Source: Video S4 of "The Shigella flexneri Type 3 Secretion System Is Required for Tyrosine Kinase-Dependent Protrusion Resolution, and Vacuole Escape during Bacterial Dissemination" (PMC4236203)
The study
The authors infect monolayers of HT-29 human intestinal cells with S. flexneri serotype 2a strain 2457T or a mutant lacking mxiG, a central component of the T3SS needle, and track individual bacteria live to test what the T3SS does in spread from cell to cell.

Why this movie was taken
It is one example of the conditional mutant, ΔmxiG/pmxiG (Ara withdrawal). Arabinose switched on mxiG during the first 30 minutes so bacteria could invade; it was then removed, and gentamicin was added to kill extracellular bacteria. Yellow: plasma membrane-targeted YFP in the host cells. Blue/cyan: bacteria expressing CFP. Single panel, spinning disc confocal, merged Z-stacks; time points 5 min apart, 17 frames (about 80 min). Tracking imaging generally began 2.5 h post infection; this clip's exact start is not given. No clock is visible in the frames seen. Scale bar 5 µm.

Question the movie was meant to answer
Where are the bacteria relative to the host cell membranes over time, how does the membrane around them change, and in which cell do they end up?

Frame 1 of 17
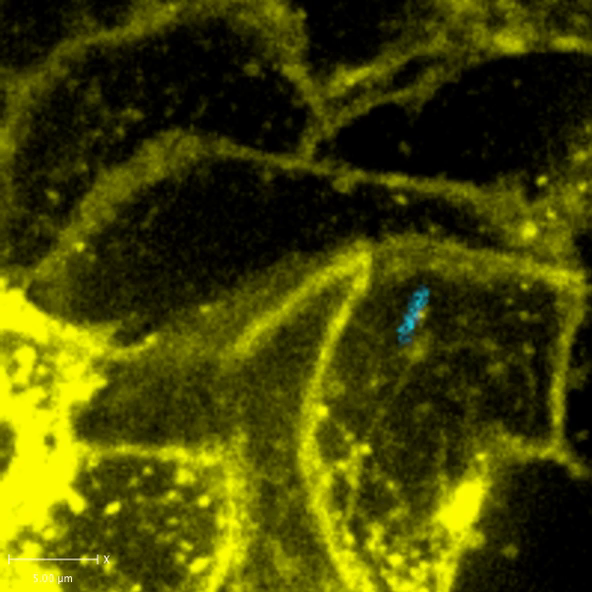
A single *Shigella* sits inside one HT-29 cell, apparently free in its cytosol: the CFP-expressing rod, about 3 µm long, lies a micrometre or two beneath the host's border, and no continuous rim of membrane-targeted YFP follows its outline. A few YFP puncta, probably endosomes or other vesicles, touch or lie near it, but in a merged Z-stack they could be above or below it.

In wild-type infections, the T3SS injects effectors that drive entry and rupture of the entry vacuole. IcsA at one bacterial pole then recruits host N-WASP and Arp2/3, and actin polymerization propels the rod into the plasma membrane. The resulting protrusion is engulfed by the neighbour, leaving the bacterium in a double-membrane vacuole that it must break to regain cytosol.

Here, arabinose supplied MxiG only for invasion. This bacterium's position fits successful entry and vacuole escape, though neither was filmed. As MxiG is not replenished, secretion should be impaired, while actin-based motility, which depends on IcsA, may persist. The test is whether the bacterium can still form a protrusion, enter a neighbour and escape the vacuole. YFP marks borders on both sides, including very bright membrane in a strongly expressing cell nearby, so crossing should be traceable.

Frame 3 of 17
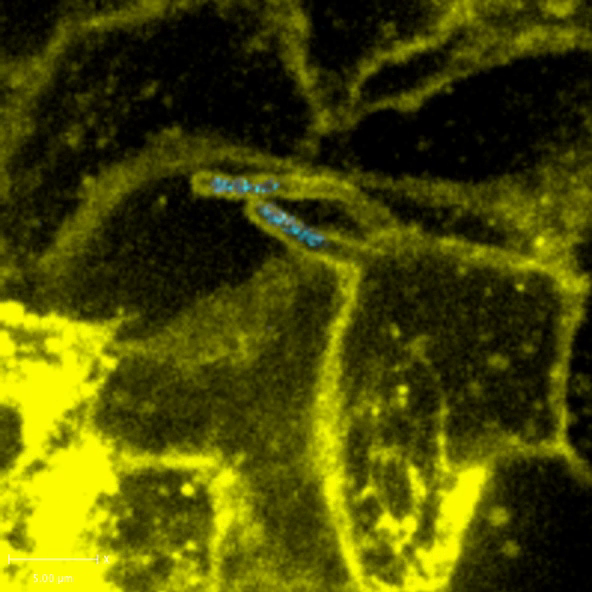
Two *Shigella* have pushed out of the first cell, so protrusion formation persists after arabinose withdrawal. Five minutes into the interval a rod lay along the border, at the corner where the cells meet; by ten minutes two rods each occupied a separate finger in the neighbour's territory. Membrane-targeted YFP outlines both fingers, roughly 11 and 7 µm long, around the tips and back to the donor's border. They are therefore still protrusions, with no sealed vacuole visible. Donor and recipient membranes probably lie too close together to resolve.

Each rod sits near its tip with a CFP-free stalk behind, as expected if an IcsA-driven actin tail, unlabelled here, is pushing. The longer finger's tip reached about 7 µm beyond the rod's position five minutes earlier, at least 1.4 µm/min. Both rods are about as long as the first, so simple division is unlikely; the second probably came from outside the imaged volume. This suggests motility needs no fresh MxiG, though residual secretion cannot be excluded.

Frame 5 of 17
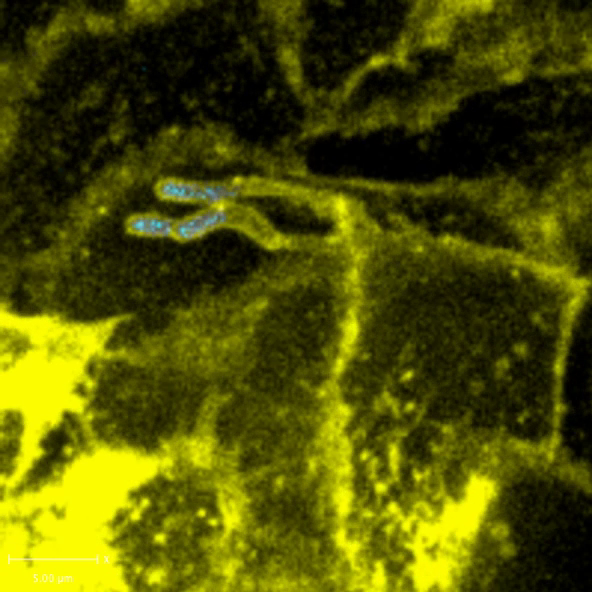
Both *Shigella* have driven their protrusions deeper into the neighbour and then stalled. In the first five minutes the lower tip advanced about 8 µm (1.6 µm/min) and the upper about 2.5 µm. By the next time point both had drawn back by up to 1 µm, so forward thrust has probably fallen to where it no longer beats membrane tension.

The stalks are also remodelling. Behind the lower rod, a wide YFP-lined compartment now narrows to a thin strand running to the donor's border, suggesting the neck has partly collapsed, perhaps as unlabelled tail actin disassembles. The strand has not thinned steadily, and the connection persists, so the bacterium is still in a protrusion rather than a sealed vacuole.

The lower bacterium is probably dividing: it was 4–5 µm long, and its CFP is now two segments meeting at a kink where the YFP membrane dips inward. Growth therefore continues inside the protrusion. Neither rod has lost its YFP rim.

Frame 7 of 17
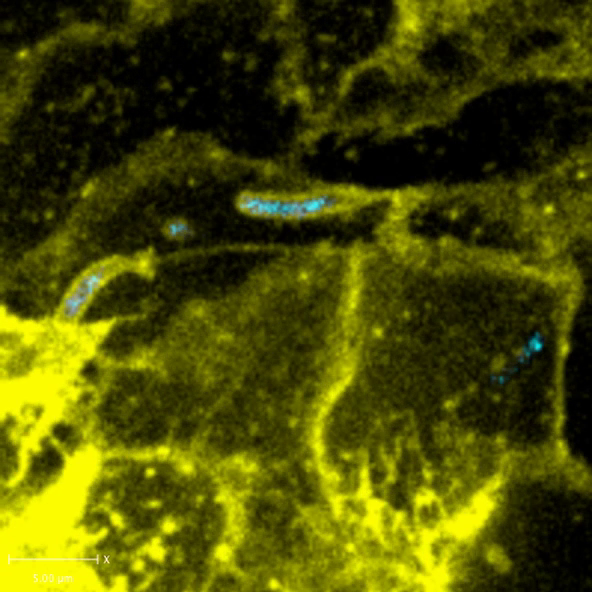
The lower *Shigella* has finished dividing, and its daughters have parted. Five minutes into the interval two rods lay side by side, each edged by YFP, while the stalk behind them collapsed into a beaded strand. By ten minutes one daughter, probably, had travelled 6–8 µm to the border of the strongly expressing cell. That outward run suggests renewed actin thrust, making the earlier stall temporary. Its curved YFP compartment ends in a bright knob, from which a thin strand appears to reach the donor border, so this looks like a stretched protrusion rather than a sealed vacuole.

The other daughter is probably the small CFP spot with a YFP rim and no visible tether. It could be in a vacuole, or a rod seen end-on.

The upper tip withdrew about 4 µm, mostly early. The donor border shifted the same way, so only part of this is protrusion shortening. Another rod, without a YFP rim, has appeared in the donor, apparently cytosolic.

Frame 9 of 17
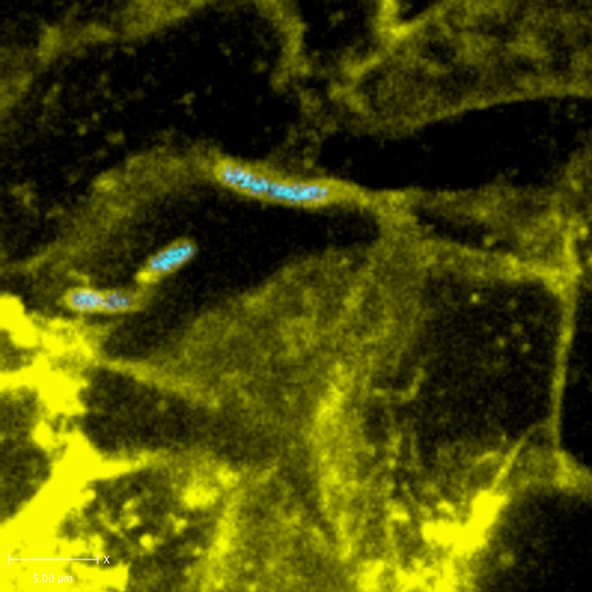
The two lower *Shigella* daughters now appear sealed off from the donor, marking a likely shift from protrusions to vacuoles. The YFP strand behind the outer rod was faint and incomplete after five minutes and is undetectable by ten. Its long, curved compartment shortened to about 4 µm around the rod, as expected when a stretched neck pinches off and tension is released. A small, hollow YFP ring appeared between the daughters, then a bright knob, probably leftover neck membrane. It may still link their compartments.

The small CFP spot is now a rimmed rod about 2.5 µm long, so it was probably seen end-on before. Both daughters keep YFP rims, so neither has visibly reached the recipient's cytosol. That fits impaired T3SS-dependent vacuole rupture, but the time since sealing is short.

The upper bacterium still has a tapering connection toward the donor; its tip re-extended by about 1.5 µm, mainly in the second five minutes. The donor's cytosolic rod is no longer visible; one seen midway, about 12 µm away among membrane folds, may be the same bacterium.

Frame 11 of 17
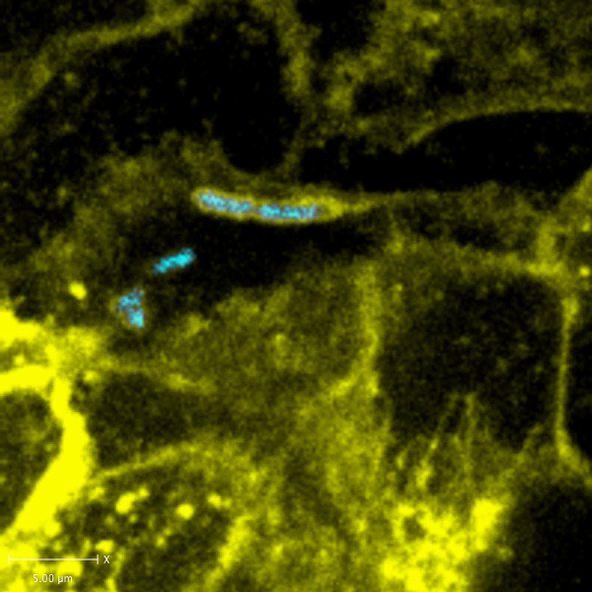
At least one *Shigella* daughter has now probably broken its vacuole and reached the neighbour's cytosol. The inner daughter lost about half of its YFP rim signal in the first five minutes, along with the bright knob beside it, and has no continuous rim by ten. Its CFP stays sharp and the upper bacterium's rim stays bright, so focus loss or bleaching is unlikely. It has barely moved, so actin-driven motility has not visibly resumed.

The outer daughter kept a clear rim at five minutes. By ten it had turned, its CFP formed two patches, and only a faint, patchy YFP halo remained, suggesting later or incomplete rupture. A YFP punctum nearby could be vacuole debris or an unrelated vesicle.

This weakens my earlier reading of impaired rupture: needles assembled before arabinose withdrawal may still secrete. The upper bacterium, lengthened to about 7 µm with a CFP gap suggesting division, keeps its rim and tapering tether, so its protrusion remains unresolved.

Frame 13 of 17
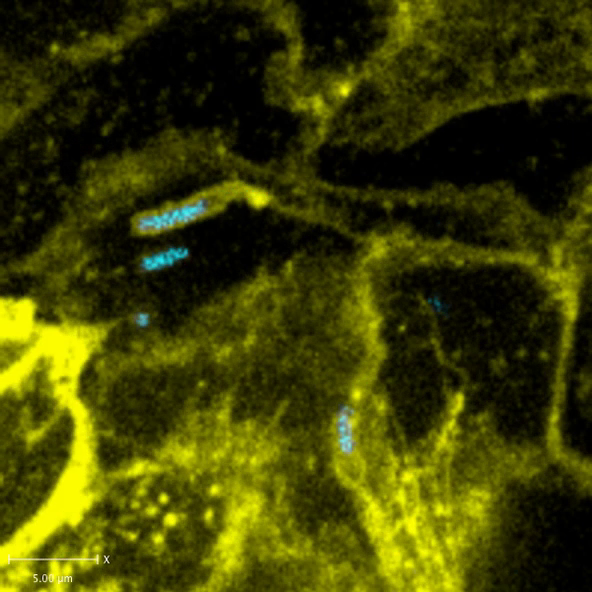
The upper *Shigella* has completed division inside its protrusion, and that protrusion now seems to be pinching off. At five minutes two daughters, each nearly 4 µm long, lay side by side at its tip, each edged by YFP, with a broad stalk still leading to the donor. The tip had not moved. By ten minutes it had advanced about 4 µm (0.8 µm/min), suggesting renewed actin thrust, and the stalk had narrowed to a strand with a bright knob behind the rod. This repeats the lower bacterium's sequence of division, outward run and neck collapse, but the strand still reaches the donor border, so sealing is unproven. Only one daughter is visible there now; the other may be stacked above or below it, or out of focus.

The inner lower daughter stays rimless and almost still, supporting escape into the recipient's cytosol. The outer one kept a partial YFP halo at five minutes, then shrank to a CFP spot, probably tilting end-on or leaving focus, so its rupture remains uncertain.

Another rod has appeared within the donor's side border and moved about 2 µm along it in the second five minutes, away from the protrusion. Border membrane on both sides obscures whether it is in the donor, in a protrusion or in the next cell.

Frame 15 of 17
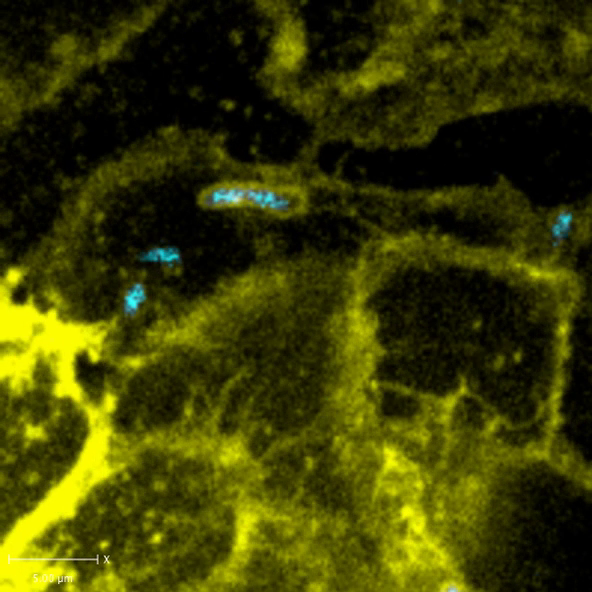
The upper *Shigella* compartment now looks like a vacuole-like protrusion: its neck has collapsed, but it still seems to be tied to the donor. After five minutes a YFP strand tapered back along the neighbour's far border; by ten, an almost continuous YFP rim closes around both ends of a capsule about 6 µm long, and a faint strand still appears to run about 4 µm to the donor's corner. In other work on HT-29 cells, such rimmed, tethered compartments precede the sealed vacuole (PMC12165337). The outer tip moved about 4 µm back toward the donor, mostly in the second five minutes, so the tether may be pulling it or actin thrust may have failed.

The CFP inside is about 4.6 µm long in two slightly kinked segments. That is too short for both daughters end to end; it fits the one visible daughter, about 4 µm long ten minutes earlier, growing and perhaps starting to divide again. Its sister remains unaccounted for.

The outer lower daughter, undetectable at five minutes, has probably returned to focus as a rod without the earlier halo. That favours its escape into the recipient's cytosol, beside its still rimless sister. Neither has moved far. Residual secretion therefore remains plausible.

The rod in the donor's side border has gone; one now at a distant border corner cannot be matched to it.

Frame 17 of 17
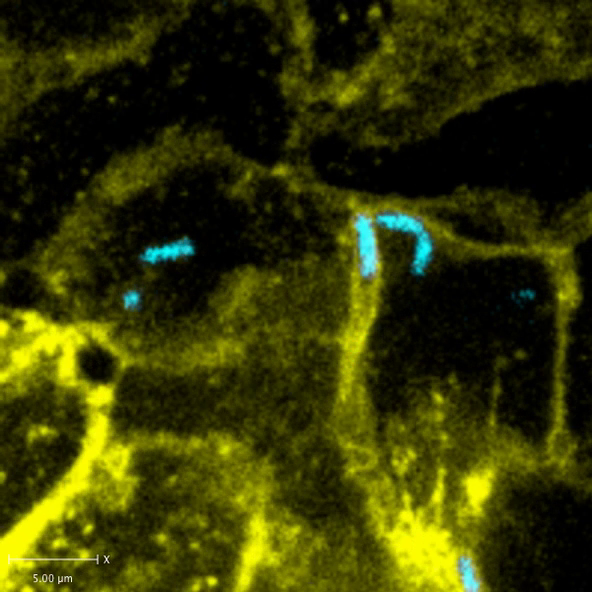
The upper *Shigella* compartment has failed to spread: it withdrew to the donor instead of staying in the neighbour as a vacuole. In the first five minutes the two-segment bacterium moved back about 6 µm to the donor's corner, its tip and sides still edged by YFP and its inner end meeting the donor border. By ten minutes a hooked, two-segment CFP body of slightly greater length, about 5.5 µm, lay just inside the donor without a continuous rim. It is probably the same bacterium, nearing division and returned to the donor's cytosol, which fits a tether that was never cut. Membrane tension could pull the protrusion in once actin thrust failed. Weakened T3SS secretion might explain why its neck never severed, but it need not: in other work about 23% of tracked *Shigella* in untreated HT-29 cells also retracted from protrusions (PMC12165337).

The lower daughters remain rimless and nearly still in the recipient, though the outer one has shrunk to a spot, probably end-on or defocused. The outcomes thus differ: probable spread and vacuole escape for one lineage, retraction for the other, perhaps reflecting unequal residual MxiG.

Another rod travelled about 5 µm along the donor's side border to the same corner, so motility persists; its compartment is unclear.

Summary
*Shigella* spreads by using IcsA-driven host actin assembly to push membrane protrusions into a neighbouring cell. A protrusion must seal into a vacuole, and the bacterium must then break that vacuole. Here MxiG was no longer replenished, yet protrusions formed quickly. A rod free in the donor's cytosol (0 min) was followed by two YFP-lined fingers at 10 min, which reached deep into the neighbour by 20 min and then stalled.

The lower bacterium divided, and its daughters parted by 30 min. By 40 min each sat in a YFP-rimmed compartment with no visible tether. The inner daughter lost its rim by 50 min, and the outer probably did between 50 and 75 min, suggesting escape into the recipient's cytosol.

The upper bacterium stayed enclosed and divided by 55 min; only one daughter could be followed afterwards. Its protrusion neck collapsed, and at 70 min it had an almost closed rim but still a faint strand to the donor. It then withdrew to the donor's corner. By 80 min a rimless, hooked body, probably the same daughter, lay inside the donor. Actin tails and secretion were not labelled, so both are inferred.

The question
Partly answered. The bacteria began in the donor, entered YFP-lined protrusions in the neighbour (frames 3–5), and then diverged. The lower daughters became rimmed without visible tethers (frame 9). The inner then lost its rim (frame 11) and ended in the recipient's cytosol. The outer probably did too, though it was often end-on or out of focus. The upper lineage kept its rim for about an hour, then one daughter apparently returned to the donor (frames 13–17); its sister's fate is unknown.

Five-minute intervals and merged Z-stacks obscure tether cutting and identity during the return. One clip cannot assign the long-lived protrusion or its retraction to MxiG loss: in the study's wild-type clips, one bacterium also retracted, within about 20 min, and another shed its rim only after about 55 min.

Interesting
1. Both lineages divided inside protrusions, and a daughter then ran outward. In other work about a quarter of bacteria lacking the T3SS effector IpgB1 divided and resumed motility in tethered compartments, while no wild-type bacteria did (PMC8903249). Weakened secretion could therefore contribute, or division may redistribute IcsA. I am fairly sure of the divisions, but not of the link. Labelled IcsA and LifeAct, with division blocked by cephalexin, would test it.

2. The upper compartment was rimmed, with a collapsed neck, yet retracted. In untreated HT-29 cells, reaching this tethered stage committed wild-type bacteria to a vacuole; blocking the host kinase PIK3C3 let them retract (PMC12165337). Failure to cut the tether is thus a candidate defect here. Confidence is moderate, because the strand is faint and the identity in frame 17 is inferred. Donor and recipient membranes in different colours, faster imaging and correlative electron microscopy would show whether the neck is cut. MxiG levels tracked in single bacteria would test whether unequal residual needles explain the two fates.

3. The inner daughter barely moved for 30 min after losing its rim, while another rod travelled along the donor border. In the study's wild-type clip, a bacterium moved about 5 µm in the interval when it shed its rim. The daughter here might lack polar IcsA, or be held by septin cages or autophagy, which restrain *Shigella* in other work (PMC6526865). The stillness is clear, the cause a guess. Septin, LC3 and actin reporters would distinguish these.

